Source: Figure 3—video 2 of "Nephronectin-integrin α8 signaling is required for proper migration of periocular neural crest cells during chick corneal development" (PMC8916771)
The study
The authors study periocular neural crest cells, which contribute to the cornea. They ask what the extracellular matrix protein nephronectin (Npnt) and a candidate receptor, integrin α8β1, do in these cells, using chick embryos and cultured tissue.

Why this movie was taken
It is part of the explant culture test. Periocular mesenchyme next to the presumptive cornea was cut from day 4 chick embryos into pieces of about 120 × 120 µm and placed on slides coated with poly-D-lysine and then recombinant Npnt. According to the caption, the medium contains a peptide inhibitor that blocks α8β1 binding to Npnt; a companion movie has no inhibitor. The treatment is known only from the file name and caption, as the frames carry no label. Single panel: bright-field in grey, Hoechst-stained nuclei in blue. One image every 3 min 27 s over 17 h, on a laser scanning microscope; some movie frames are repeats. No clock or scale bar.

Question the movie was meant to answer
How do the explant and its cells behave over time on Npnt when α8β1 binding is blocked?

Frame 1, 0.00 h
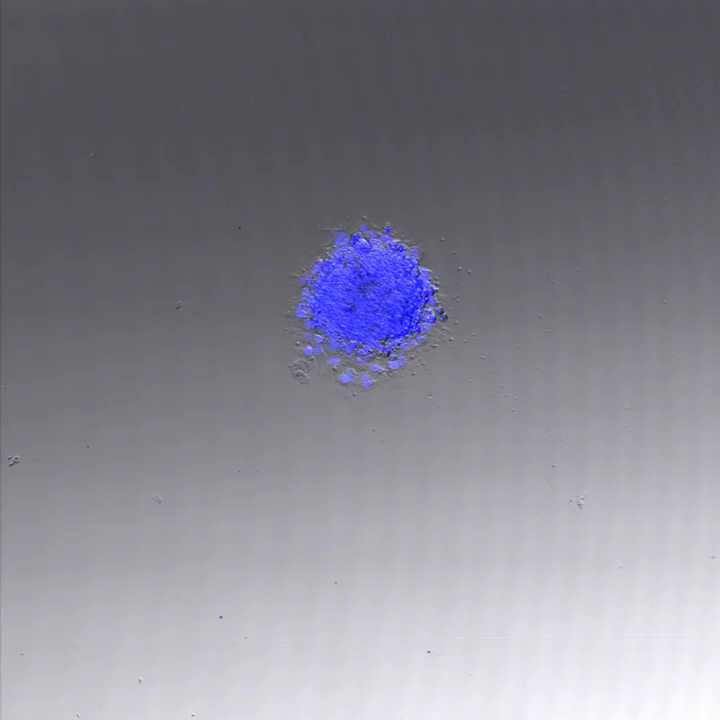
The explant is a piece of day 4 chick periocular mesenchyme, rich in neural crest cells that, in the embryo, migrate between the lens and the surface ectoderm to build the corneal endothelium and stroma. To move, such cells push out actin-driven protrusions, grip the matrix through integrins and pull themselves forward. Npnt carries an RGD site that α8β1 is known to bind, so on this coating the receptor could supply that grip. The peptide should occupy the receptor and test how much spreading and migration depends on it. Poly-D-lysine can still hold cells by charge, and other integrins may contribute, so attachment alone would not show that the block has failed.

At the start, most cells remain packed in a compact mound, where the Hoechst-stained nuclei overlap too densely to separate. The explant has already attached and begun to loosen at its rim: fine protrusions and thin cell margins fringe it, and a few nuclei lie separately just beyond one side, in cells that have probably crept out or were loosened by dissection. The surrounding Npnt is essentially empty of nucleated cells. Hoechst marks every cell type, so it cannot single out the neural crest.

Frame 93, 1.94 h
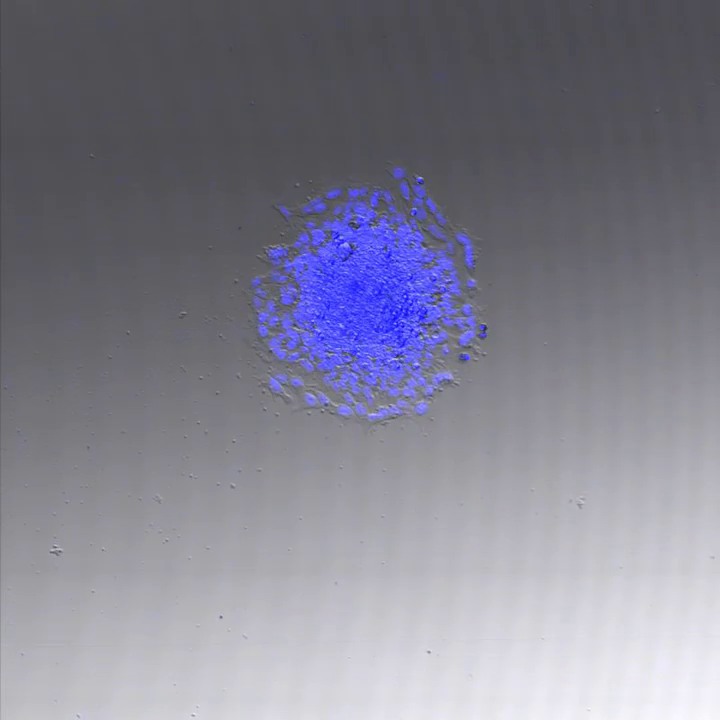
The explant is flattening onto the substrate and shedding a sheet of cells on all sides, so the peptide has not stopped early spreading. Nuclei that overlapped in the mound now lie singly in a ring several cells deep, and the outgrowth's diameter has risen steadily by about 60%. Two hours is too short for division to explain this; cells are probably crawling out while the mound settles under its own adhesion. In the companion movie without inhibitor the front advances at about the same pace over its first two hours, so early spreading here shows little dependence on α8β1. Traction could come from other integrins, incomplete block or matrix the cells carry with them, with poly-D-lysine aiding attachment.

The front cells mostly stay close together rather than scattering. Along parts of the margin they stretch parallel to the edge, with elongated nuclei in arcs and gaps behind them, which suggests that neighbours pull on one another and share tension around the rim. A few small, round cells at one side remain unspread, and may be damaged or dying.

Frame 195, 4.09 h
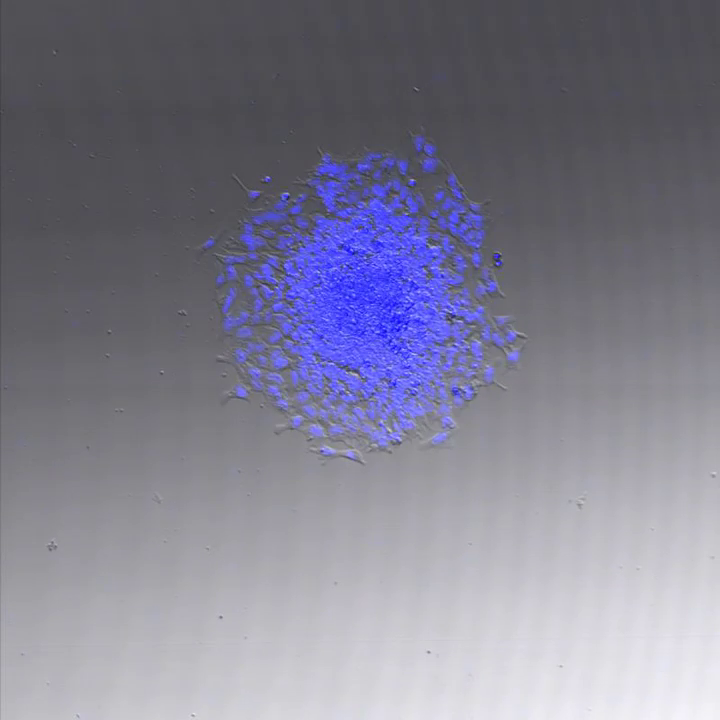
The cells keep moving outward despite the inhibitor, but at about two-thirds of their pace in the first two hours: the outgrowth gains a little over a quarter in diameter, and the ring of separate nuclei widens on all sides. The companion explant without inhibitor eases off too, so this early slowing need not reflect the block. The dense centre persists while its border loosens, so the mound is probably still supplying cells to the sheet.

More cells at the front now polarise outward. Pointed processes extend over the free Npnt, one long and thin ahead of its nucleus, and the earlier smooth arcs break into a ragged margin, although a few cells still stretch along the edge. Cells can therefore still protrude and gain traction. In other neural crest cells, contact through N-cadherin inhibits protrusion at the contact and favours it at the free edge (PMC2913244), and it may do so here. Few cells leave completely, so neighbours probably remain attached.

Of the round, unspread cells, a pair shifts along the margin, perhaps carried passively, while the advancing sheet surrounds another. Their failure to spread still fits damage or death.

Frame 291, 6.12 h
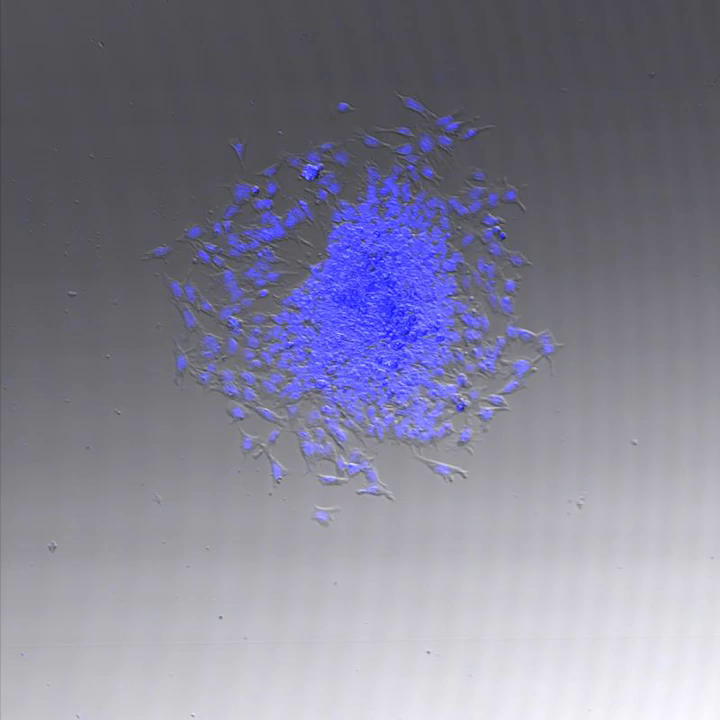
The outgrowth is changing from a mostly connected sheet into a looser network of individually crawling cells. It gains about another quarter in diameter, so migration continues without an obvious stall under the inhibitor. Gaps widen between the outer cells, many of which are now spindle-shaped or branched, and a few stand alone on bare Npnt ahead of the rest. Contacts are evidently breaking, although long processes still link many neighbours.

The dense core is separating from part of this outgrowth. Its border sharpens, then on one flank it draws back abruptly in the last 20 minutes or so, leaving a nearly cell-free wedge crossed by thin processes. So fast a change fits recoil of a contractile, cohesive mass better than gradual emigration alone. Outward traction by the rim probably opposes it. Weak core adhesion could contribute: in the companion movie without inhibitor the dense centre is still spreading at this stage and shows no such wedge. That fits an effect of the α8β1 block, but one explant of each kind, of different starting size, cannot prove it. On this flank, the core's supply of cells to the outgrowth appears interrupted.

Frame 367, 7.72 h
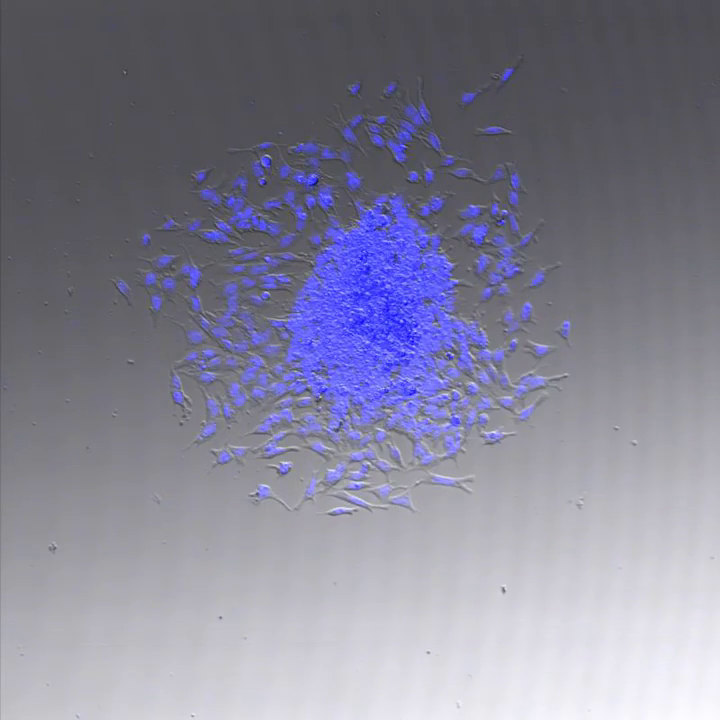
The core is contracting into a smoother, more compact mass and losing its links to the outgrowth on most sides. Its tapered tip draws back within about 15 minutes, and a thin strand of cells that stretches from its shoulder toward the outgrowth is gone by the end. The last quarter hour also smooths and steepens the flank that recoiled earlier. These jumps between slower phases fit tethers under tension that stretch and then fail, probably as actomyosin contraction and cell-cell cohesion in the core outdo its grip on the substrate. One side remains continuous with a dense field of cells, where the core may still supply emigrants.

The outgrowth now widens by only about a tenth, so the front has slowed. Its cells remain motile: a pair joined by a thin process leads onto bare Npnt, while elsewhere followers fill in behind a nearly stationary margin. Reduced supply, fewer crowding contacts or less persistent movement could explain the slowing; the inhibitor's part cannot be judged from this movie alone.

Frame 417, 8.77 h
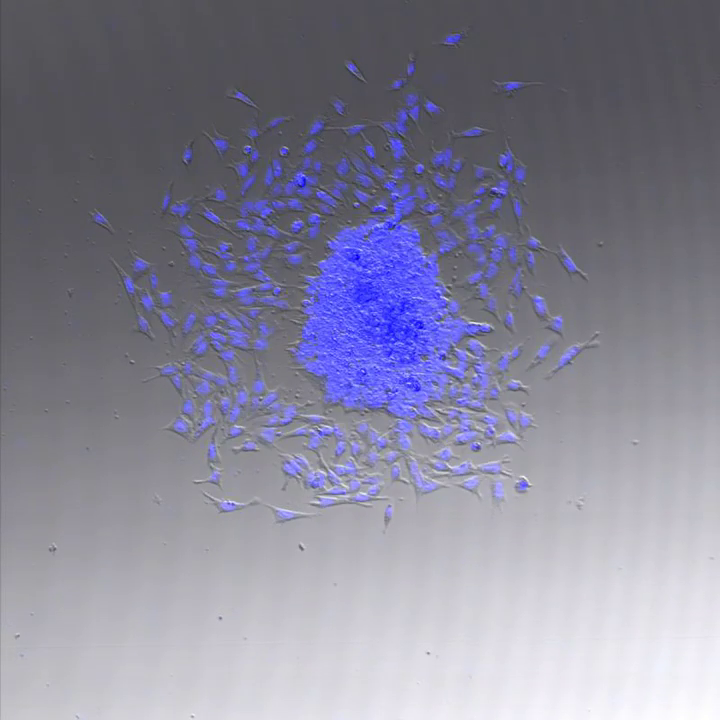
The core is now pulling free of the last side where it was continuous with the outgrowth. A nearly cell-free moat opens along that flank in the first half hour and widens, and a remaining tongue of tissue stretches toward the outgrowth, then largely withdraws by the end. The core's opposite tip is likewise drawn to a point by a short chain of cells before rounding back. These delayed failures support tethers under tension, with cohesion and contraction outdoing the core's grip. Its footprint shrinks by about a sixth, mostly by compaction, though some cells may have left. A few bridges remain, so supply of emigrants is probably reduced rather than ended.

The outgrowth widens by 6–9%, unevenly but at about the same hourly pace as before, so the front does not falter as the core lets go. Isolated spindle-shaped cells lead on some sides, where one earlier leader stalls and another overtakes it; below the former connection, cells stretch along an almost stationary margin. Motility therefore persists without the core, but with less consistent outward direction, and whether the α8β1 block contributes remains open.

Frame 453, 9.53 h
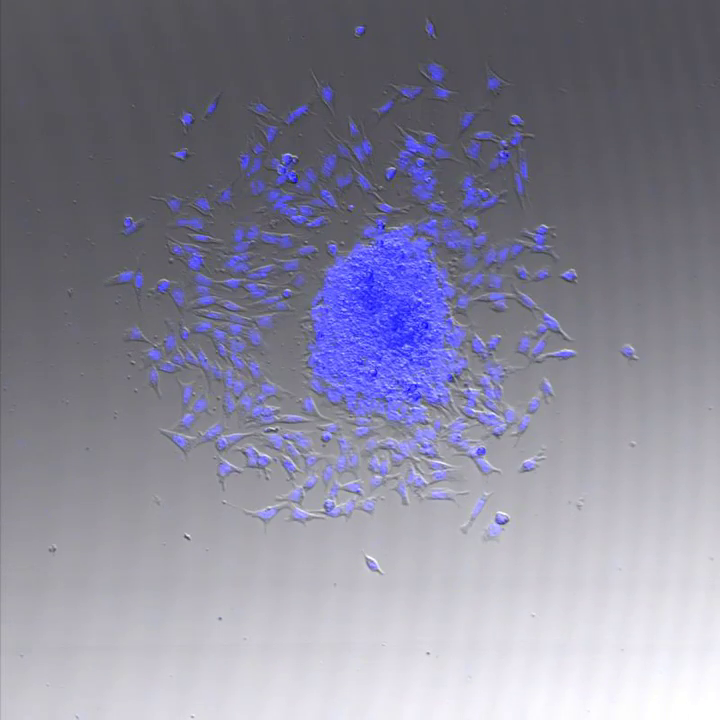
The core has mostly stopped shrinking. Its remaining tongue withdraws within the first quarter hour, consistent with one of the last tethers failing, and its sides then round up with little further loss of area. The moat stays open on the detached flank, where elongated outgrowth cells lie roughly in parallel, pointing away from the core. Few turn back into the free space, so they probably retain outward polarity. Along the opposite lower edge, the core's border loosens into separable nuclei that meet the outgrowth, so some emigration may continue there.

The front gains about another 6% in diameter, much as in the hour before. What looks like one leader on the right is a pair of cells: two nuclei become distinct by about 9.1 h, and the pair draws out end to end into a long spindle. Within about eight minutes near 9.5 h they part. The inner cell shortens back toward the outgrowth, while the outer one rounds and is left alone some two cell lengths ahead. Their contact probably failed under opposed pulling, leaving both cells with weakened grip for a moment. On the far side a former leader draws back. Protrusion and detachment therefore still work under the inhibitor, though grip may be intermittent. A few rounded cells gather within the outgrowth; their fate is unclear.

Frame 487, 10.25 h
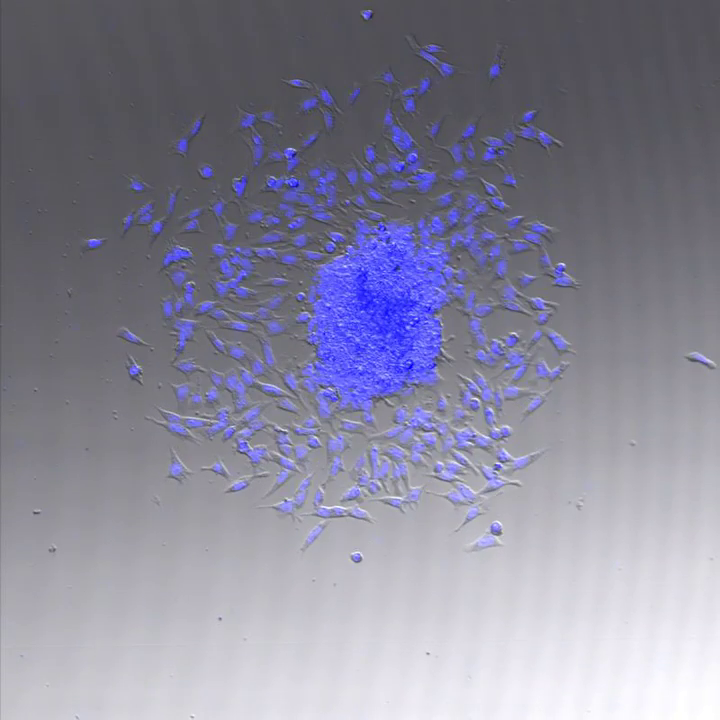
The core has begun to shrink again, so its pause noted at 9.53 h was temporary and the emigration route I suggested along its lower border is largely closing. That border, which had been loosening into single nuclei, sharpens by about 10 h as a gap opens between it and the outgrowth. A lobe on the neighbouring flank bulges outward, then draws in within the last eight minutes or so. The footprint falls by roughly a tenth to a fifth, again in a jump that fits tethers failing under tension. Cells still bridge the core's upper shoulder.

The overall front gains little, but the lone cell farthest ahead elongates and travels about two cell lengths straight outward. It can therefore migrate persistently with no visible neighbours, despite the inhibitor. Another isolated spindle-shaped cell instead rounds up around 10 h and stays round, which could be loss of grip or entry into mitosis; no division is visible yet. Adhesion thus seems to vary between cells.

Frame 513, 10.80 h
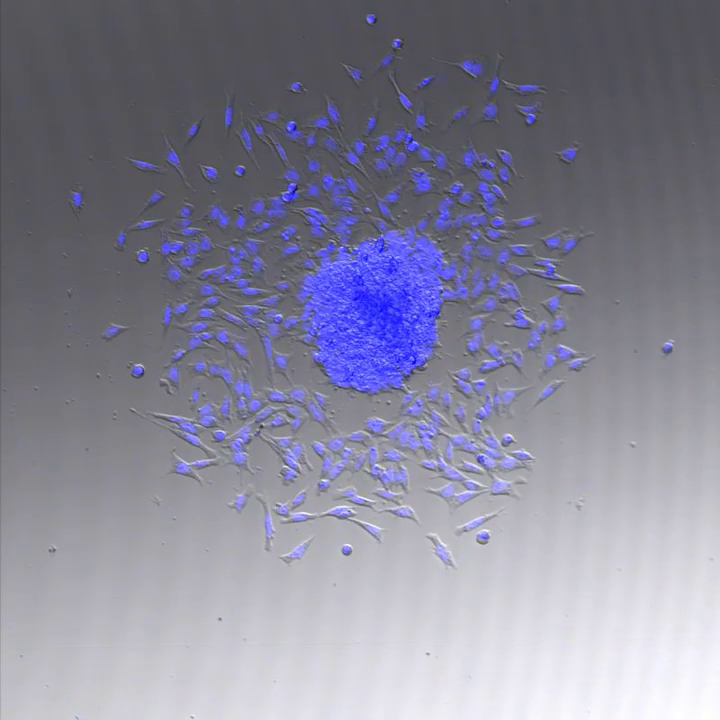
The core is now rounding more than shrinking, as expected if its cohesion and cortical tension dominate once most tethers have failed. Its lower corners draw in first. The tapered remnant between them persists until about 10.7 h, then withdraws by 10.8 h, leaving a smooth convex border and a wider moat. The footprint falls by only about a tenth, while the opposite flank bulges slightly, so much of this is probably tissue rearranging. Cells still abut its upper shoulder, the likeliest remaining route for emigration.

The front gains little. Upper outgrowth cells stretch radially, but a lower leader travels mainly along the margin, so direction remains inconsistent. The farthest isolated cell stalls, then from about 10.6 h shortens, rounds and shifts inward by about a cell length, so its persistent outward run has ended. Its outer adhesions probably released, though mitotic rounding remains possible. Several other marginal cells also round up; whether the α8β1 block weakens their grip needs the companion movie.

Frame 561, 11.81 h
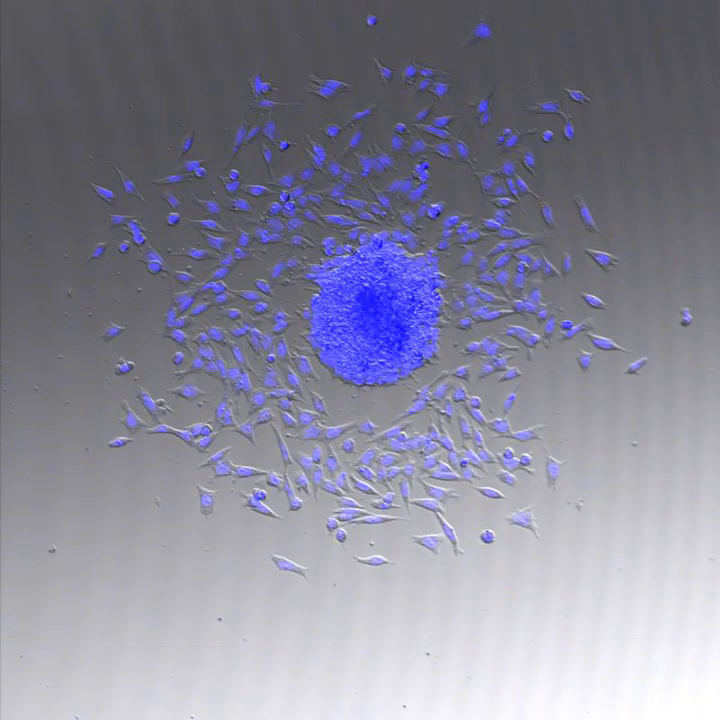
The core keeps rounding and compacting, losing perhaps another tenth of its footprint. Its upper lobe draws in by about 11.3 h; the opposite shoulder is pulled to a corner until 11.6 h, then largely relaxes, as before when tethers gave way. Along the top, the border loosens into separable, partly rounded cells. This supports that route as the last likely exit, though I see no clear stream leaving.

Emigrants remain motile under the inhibitor. One upper leader crawls about two cell lengths outward with steady direction, and several spindle-shaped cells extend the flank on the core's right, while the lower front barely advances. The far isolated cell that had rounded spreads again by 11.0 h as an apparently single cell, favouring temporary loss of grip over completed mitosis. It moves obliquely, then rounds again by 11.8 h, now looking two-lobed. Other rounded pairs appear at the margins; some may be dividing, but separation into daughters is not clear.

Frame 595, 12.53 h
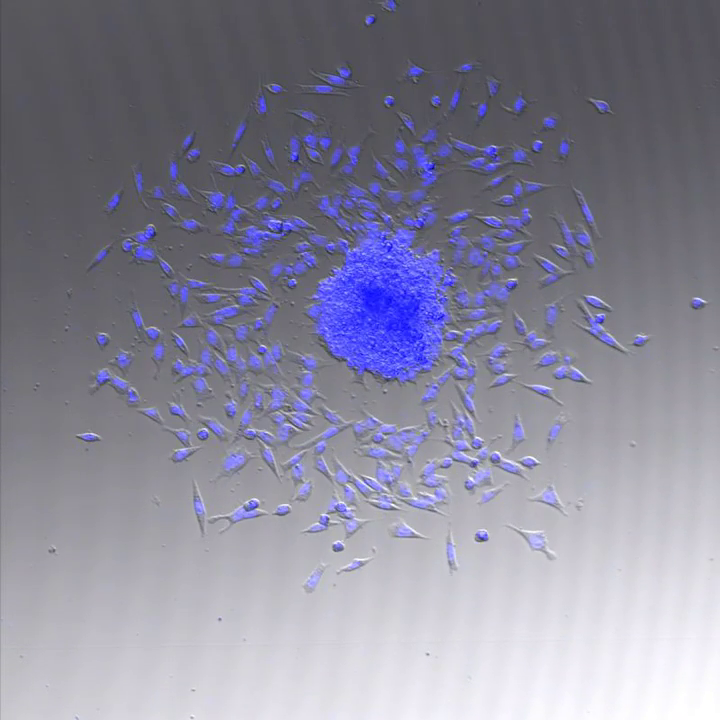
The core has nearly stopped compacting, and its border is loosening again. Its footprint changes by no more than a few percent, its upper left corner relaxes by about 12.3 h, and partly separate cells and short processes roughen the rim. By 12.5 h the top narrows into a fan of cells continuous with the outgrowth, so the exit I called likely at 11.81 h now looks more open. Cohesion and tension may have reached balance with traction and protrusion there, although crowding at the top could also be cells pressing back. The moat below persists.

Under the inhibitor, emigrants still move outward. The upper leader leaves the field by about 12.4 h. Another cell extends a long process to an isolated round cell by 12.0 h, then crosses the gap and passes it, while the round cell barely moves. The far isolated cell that looked two-lobed respreads as one by 11.9 h, which again favours intermittent grip over division. The lower front gains modestly.

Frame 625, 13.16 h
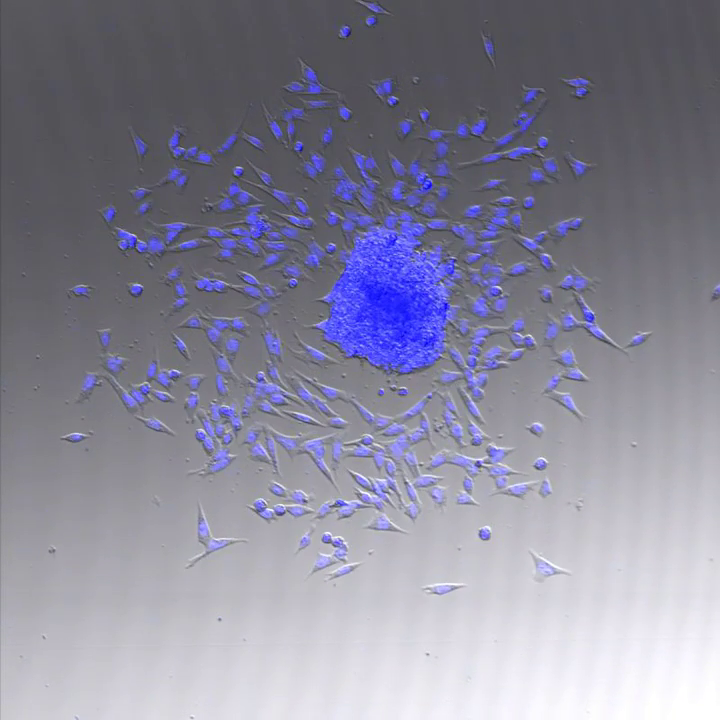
The core shrinks only slightly while its cohesion and its remaining links stay roughly balanced. Its left lower corner is drawn into a point by about 12.95 h, then mostly relaxes within some ten minutes, leaving short spikes; this repeats the pattern of tethers that load and give way. At the top, the fan of cells stretches radially, but by 13.1 h the core's border there is rounder and the cells above it more distinct. The exit that looked open at 12.53 h may thus have released a few cells before narrowing again. Beneath the core, small round bodies, some Hoechst-positive, appear in the moat from about 12.8 h, and one rounded cell comes away from the lower rim by 13.1 h. These are probably shed or dying cells rather than migrants.

Emigrants still migrate under the inhibitor. One upper cell runs about a cell length or more ahead, several lower leaders advance, one of them then turning along the margin, and the far isolated cell reaches the field's edge. Below the core, spindle-shaped cells now curve along the moat without closing it. At the upper right, a follower crawls up to a lone spindle and touches it by about 12.95 h. Within ten minutes both turn and the spindle rounds, so contact makes them reorient.

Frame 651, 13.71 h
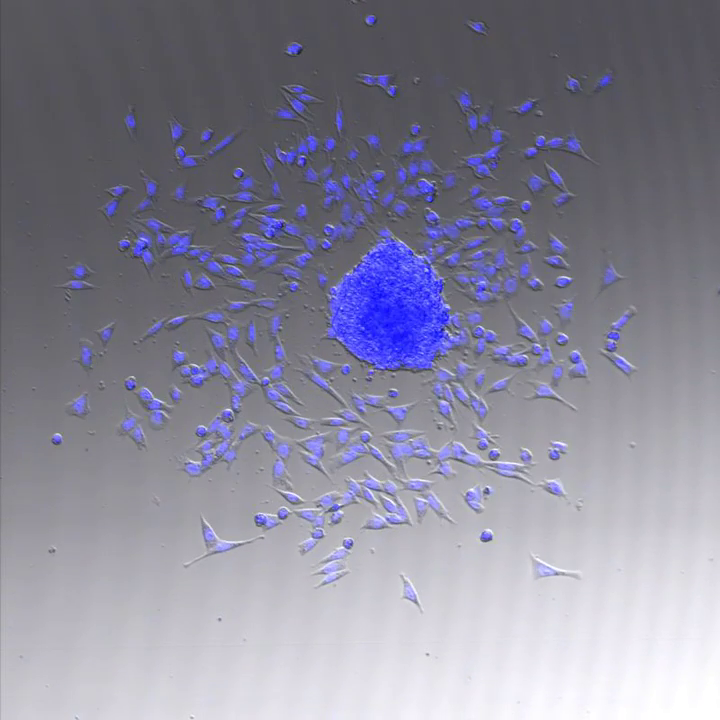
The core is losing its broad upper connection, so the exit at the top narrows further. The spikes on its left flank withdraw by about 13.35 h, leaving a smooth border. From then on its top tapers to a point while the cells fanned above it separate and bare gaps open at its shoulders. The footprint falls by about a fifth in half an hour, its fastest loss so far, partly because the loose cells at the top part from it. This probably reflects tension focused on a few remaining tethers, with cohesion rounding the rest. Cells still abut the right flank, so limited emigration could continue there, but I see no clear stream.

Emigrants remain motile under the inhibitor, although the front gains little overall. The lone cell below the lower front rounds at about 13.4 h, then respreads as one cell within roughly five to ten minutes and turns outward, again favouring intermittent grip over division. An isolated cell on the left rounds by 13.35 h and stays round. Ahead of the lower front, a pair of touching cells on the left and a single cell on the right are well spread with long processes but barely travel, so firm adhesion does not by itself produce migration.

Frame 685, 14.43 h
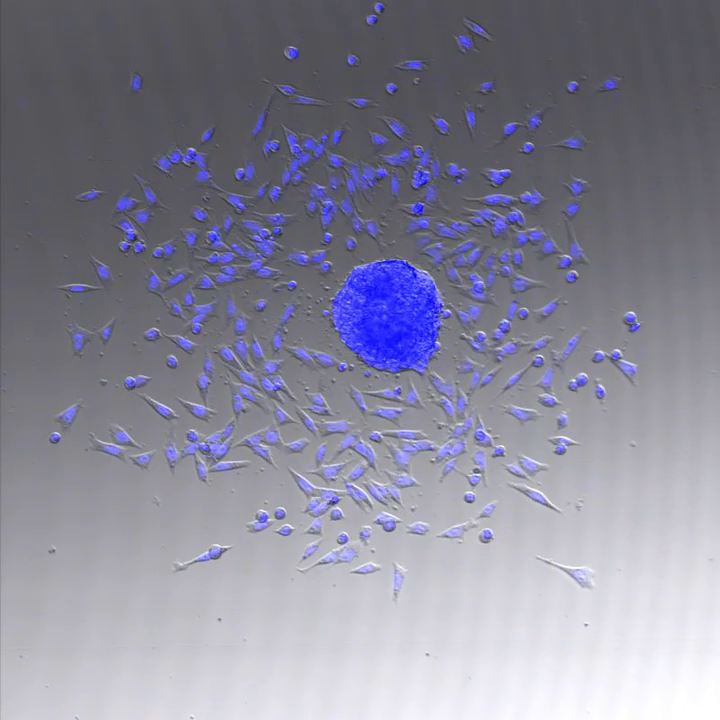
The core is giving up its upper tether and rounding into an almost free, smooth mass. Its tapered tip still reaches toward the outgrowth at 13.84 h, then draws back by 13.94 h and is smoothly convex by 14.07 h. The right flank, which I had left as a possible exit, also largely clears. Footprint falls by about a fifth, fastest while the tip withdraws, again as if stored tension and cohesion took over once the link failed. Only the lower right corner still points toward neighbouring cells, so supply of new emigrants is probably close to ended.

Emigrants stay motile under the inhibitor, and more isolated cells now lie ahead of the upper front. The single leader on the lower right now elongates and shifts its body about a cell length outward, trailing a long tail. In the touching pair on the lower left, the upper cell pulls in its process from about 13.8 h and rounds up against its partner by about 14.0 h. The partner stays stretched beneath it, with a spread front, and makes little net advance. Two cells in contact on the same Npnt can therefore differ sharply in grip.

